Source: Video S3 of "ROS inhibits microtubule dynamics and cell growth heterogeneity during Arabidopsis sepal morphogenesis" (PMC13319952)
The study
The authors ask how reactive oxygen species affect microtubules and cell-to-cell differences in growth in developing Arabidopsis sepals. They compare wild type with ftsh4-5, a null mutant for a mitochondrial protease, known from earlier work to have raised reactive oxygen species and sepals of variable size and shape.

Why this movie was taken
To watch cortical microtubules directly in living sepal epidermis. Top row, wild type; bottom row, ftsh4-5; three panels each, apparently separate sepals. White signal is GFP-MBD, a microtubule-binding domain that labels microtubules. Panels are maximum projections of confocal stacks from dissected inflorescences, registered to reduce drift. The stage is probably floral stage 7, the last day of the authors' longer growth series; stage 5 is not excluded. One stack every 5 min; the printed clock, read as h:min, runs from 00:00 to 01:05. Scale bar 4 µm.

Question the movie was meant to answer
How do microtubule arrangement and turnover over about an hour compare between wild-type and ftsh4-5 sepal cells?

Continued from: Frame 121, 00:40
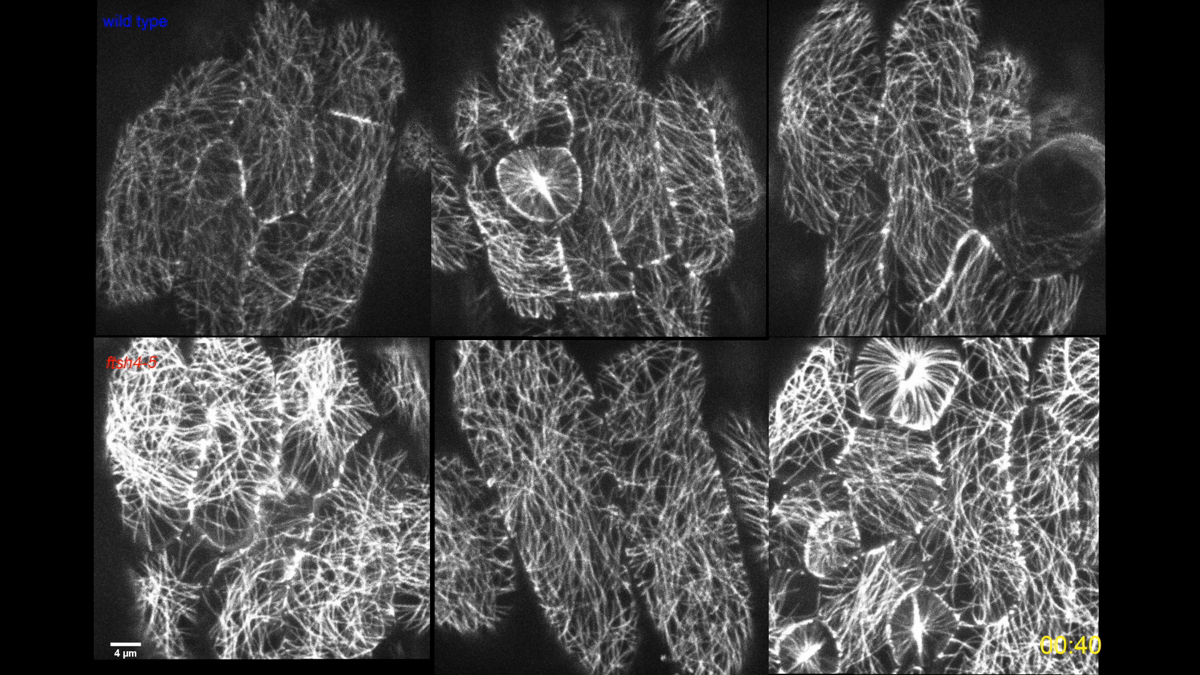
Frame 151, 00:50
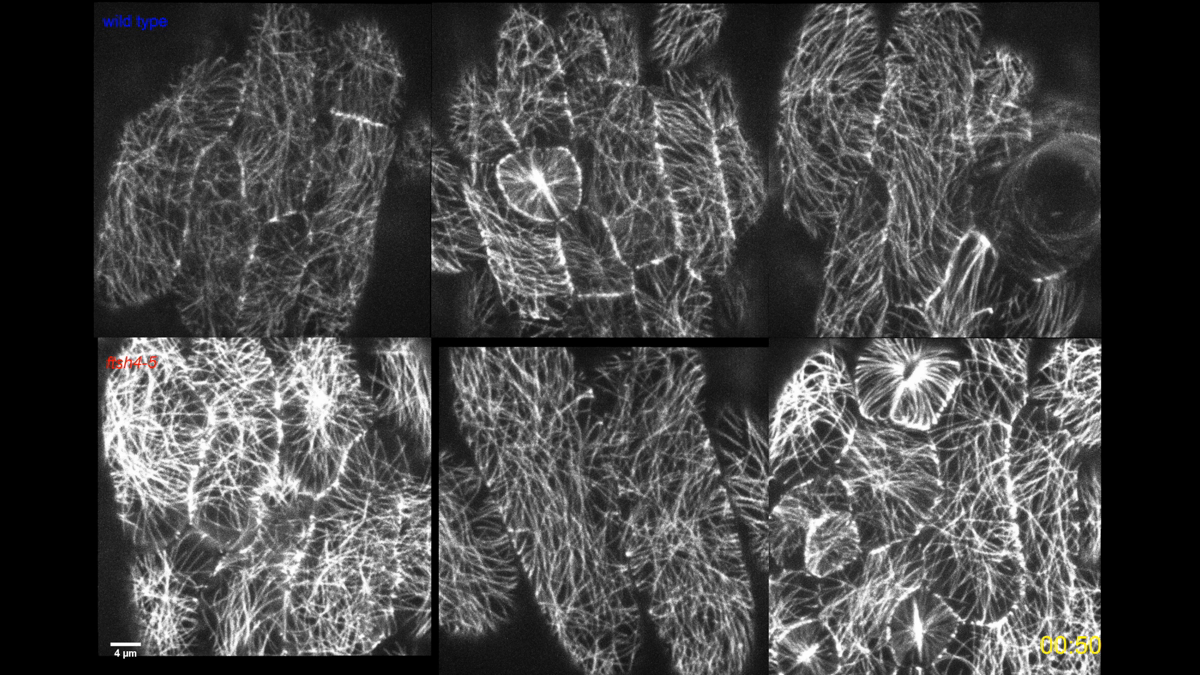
A wild-type cell has switched from a mesh toward an aligned array: the lower half of the cell bordering the probable trichome fills with nearly parallel lengthwise strands, clearest at 00:45 and still present at 00:50. Several neighbouring strands share the new direction at once, so coordinated reorganisation is likelier than chance, although a deeper sample could contribute. The trichome itself shows a wider, hollow ring.

The bright ftsh4-5 sepal again retains many crossed strands through both steps. Its intense knot splits by 00:45 into a bright spot and a small hooked strand, and the spot is still there at 00:50, in line with the wall between two lower cells. It is probably part of a side-wall array caught at varying depth rather than a bundle coming apart.

In the same sepal, the domed upper cell shows strands radiating from a bright centre, as it did at 00:10 and 00:30. Most of these strands are replaced in each step, so this pattern outlives its polymers; a crown seen in projection could produce it.

Radial stomatal arrays persist in both genotypes.

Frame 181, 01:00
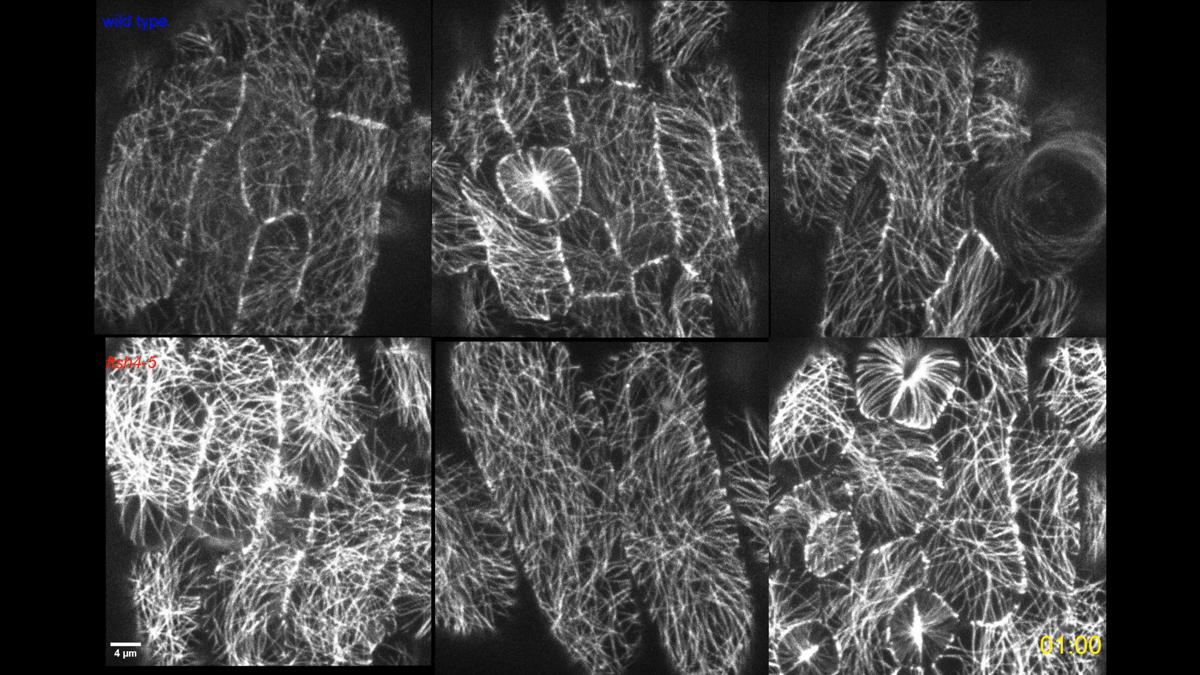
Cortical microtubules keep turning over in both genotypes, and the newly aligned wild-type array is already loosening. In the cell bordering the probable trichome, the parallel lengthwise strands in the lower half persist at 00:55 but are more crossed by 01:00. Alignment there lasted only about 20 min, so in this wild-type cell order forms and dissolves well within the hour, unless depth hid it.

The domed cell of the bright ftsh4-5 sepal replaces almost all its radiating strands: they spread into a looser mesh at 00:55, then gather around a bright centre again by 01:00. Its neighbours keep many crossed strands through the same two steps. The tall crossed cells in the mutant sepal with several stomata retain strands just as well.

The two long mutant cells replace most strands yet remain more aligned than during the first 20 min. The lower part of one fans outward toward its flank, so local order still varies within a cell.

The first wild-type sepal gains long side-wall junctions, fitting a deeper sample. Stomatal arrays stay radial, although the wild-type midline looks more star-like, perhaps through depth.

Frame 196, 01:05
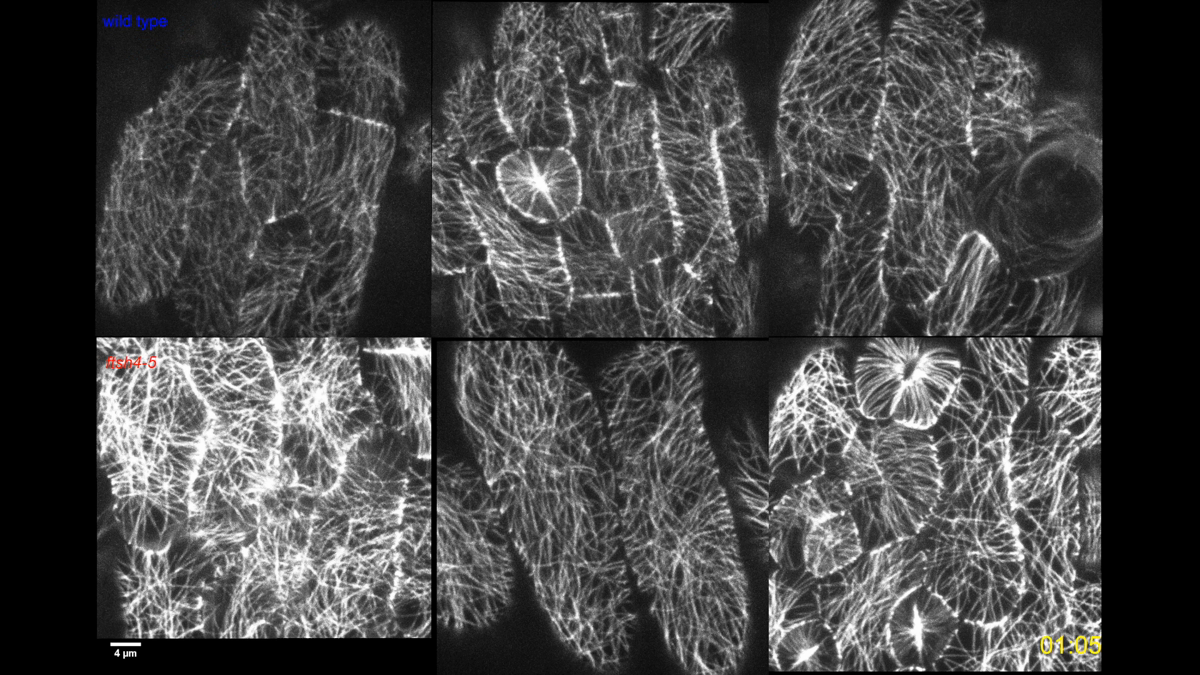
Cortical microtubules were still turning over at the end of the series. In the bright ftsh4-5 sepal fewer strands match than in most earlier steps, and fine microtubules appear in formerly dark gaps while a peripheral cell keeps a bright end wall, so this sepal was probably sampled deeper or moved. The mutant with several stomata, whose outlines are steady, again keeps many crossed strands. The first wild-type sepal loses junction dots and the long mutant cells separate, both fitting a shallower sample. Stomatal arrays stay radial in both genotypes.

Over 65 min, then, both genotypes replace strands, but crossed meshes in two of three ftsh4-5 sepals keep theirs for 5 to 10 min and longer more often than wild type does. Few survive half an hour. The third mutant sepal turns over about as fast as wild type and ends more aligned than it was at 00:20. In wild type, the pavement cell beside the stoma also ends with more parallel strands than at 00:00. Whether reactive oxygen species, crossed geometry or reporter level slows turnover is not shown.

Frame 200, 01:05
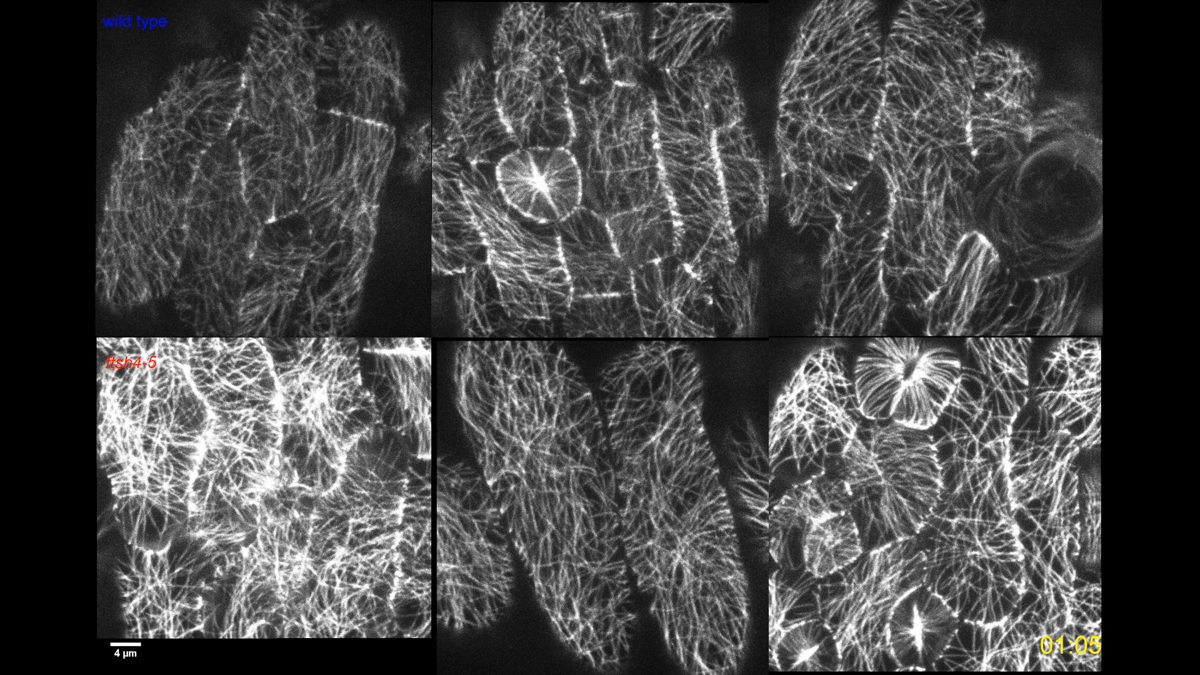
The microtubule arrays show no change: the clock stays at 01:05, and even fine strands in the long ftsh4-5 cells and junction dots in the wild type match exactly. Since many such strands were being replaced in every real 5 min step, this is almost certainly the last stack held on screen, not a pause in turnover, and it adds no evidence on stability in either genotype.

The held view shows how uneven the mutant sepals are: the two long cells carry strands about as fine as those in wild type, and the strongest signal is in the other two mutant sepals, the same two in which crossed strands lasted longest. That link could reflect real variability between mutant sepals, but a higher reporter level could itself brighten and stabilise microtubules, and cell stage or imaging depth could also differ. With three sepals per genotype, slower turnover remains a likely but unproven effect of losing FtsH4.

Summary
Sepal epidermal cells keep their cell-type microtubule arrays while replacing individual polymers, but at different rates in different cells. In plant cells generally, these arrays guide cellulose deposition and so influence growth direction. At 00:00, pavement cells of both genotypes hold partly aligned or crossed meshes, probable young stomata have radial arrays, and a probable wild-type trichome has hoops.

In wild type most pavement strands are gone from their place within 5 min, probably through growth, shrinkage and severing. In two of the three ftsh4-5 sepals, crossed strands are retained far better: one long arc stays in place from 00:15 to 00:25. Few strands survive 30 min anywhere. No spindle or preprophase band is clear.

Some pavement arrays also change order. The cell bordering the wild-type trichome goes from a mesh to lengthwise strands at 00:45, then loosens by 01:00. The two long ftsh4-5 cells are mostly crossed from 00:10 to 00:20 and more aligned from 00:35, one end turning from oblique to steep. Sampled depth shifts repeatedly across the domed cells and adds to these changes, but the gap between the long cells explains their order poorly.

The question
The movie gives a qualified answer. For turnover, the strand pattern shared by stacks 5 min apart (correlation above a 45 min baseline) averages about 0.25 in crossed cells of the bright ftsh4-5 sepals and about 0.08 in wild-type pavement cells. The difference survives artificial dimming and added noise. It is not uniform: the two long ftsh4-5 cells (about 0.1) and a domed cell in a bright sepal (0.06) resemble wild type. ftsh4-5 arrays are therefore not frozen, but crisscrossed ones persist longer.

For arrangement, two mutant sepals show brighter, crossed strands, yet unsaturated strands are as wide as in wild type, about 0.4 µm; the third resembles wild type. Reporter level could brighten and stabilise strands together, and mesh density or depth may affect the match. Three sepals per genotype are few, and nothing here measures reactive oxygen species or growth.

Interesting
1. Stability differs between neighbours. In the brightest mutant sepal, a domed cell keeps strands radiating from a bright centre for much of the hour while replacing nearly all of them, beside cells that keep many crossed strands. Crossings may protect strands from severing, or the dome's depth may vary more. Confidence is moderate for the difference, low for its cause. Fast imaging of the outer face alone and a severing marker would test it.

2. Wild-type cells align one by one. In the sepal with one stoma, the narrow cell on the far side becomes oblique and more parallel by 00:30, and the pavement cell beside the stoma also becomes steadily more parallel. Local stress or growth could tune each cell. Confidence is moderate. Tracking each cell's growth with outer-face anisotropy would test it.

3. Stomatal arrays stay radial in both genotypes for 65 min. Gamma-tubulin and dense microtubule bundles have been found at guard-cell pore sites (reviewed in PMC3212562), so nucleation there could renew them; longer-lived strands could also contribute. Persistence is clear, its cause is not. EB1 comet tracking and photobleaching recovery would separate these.

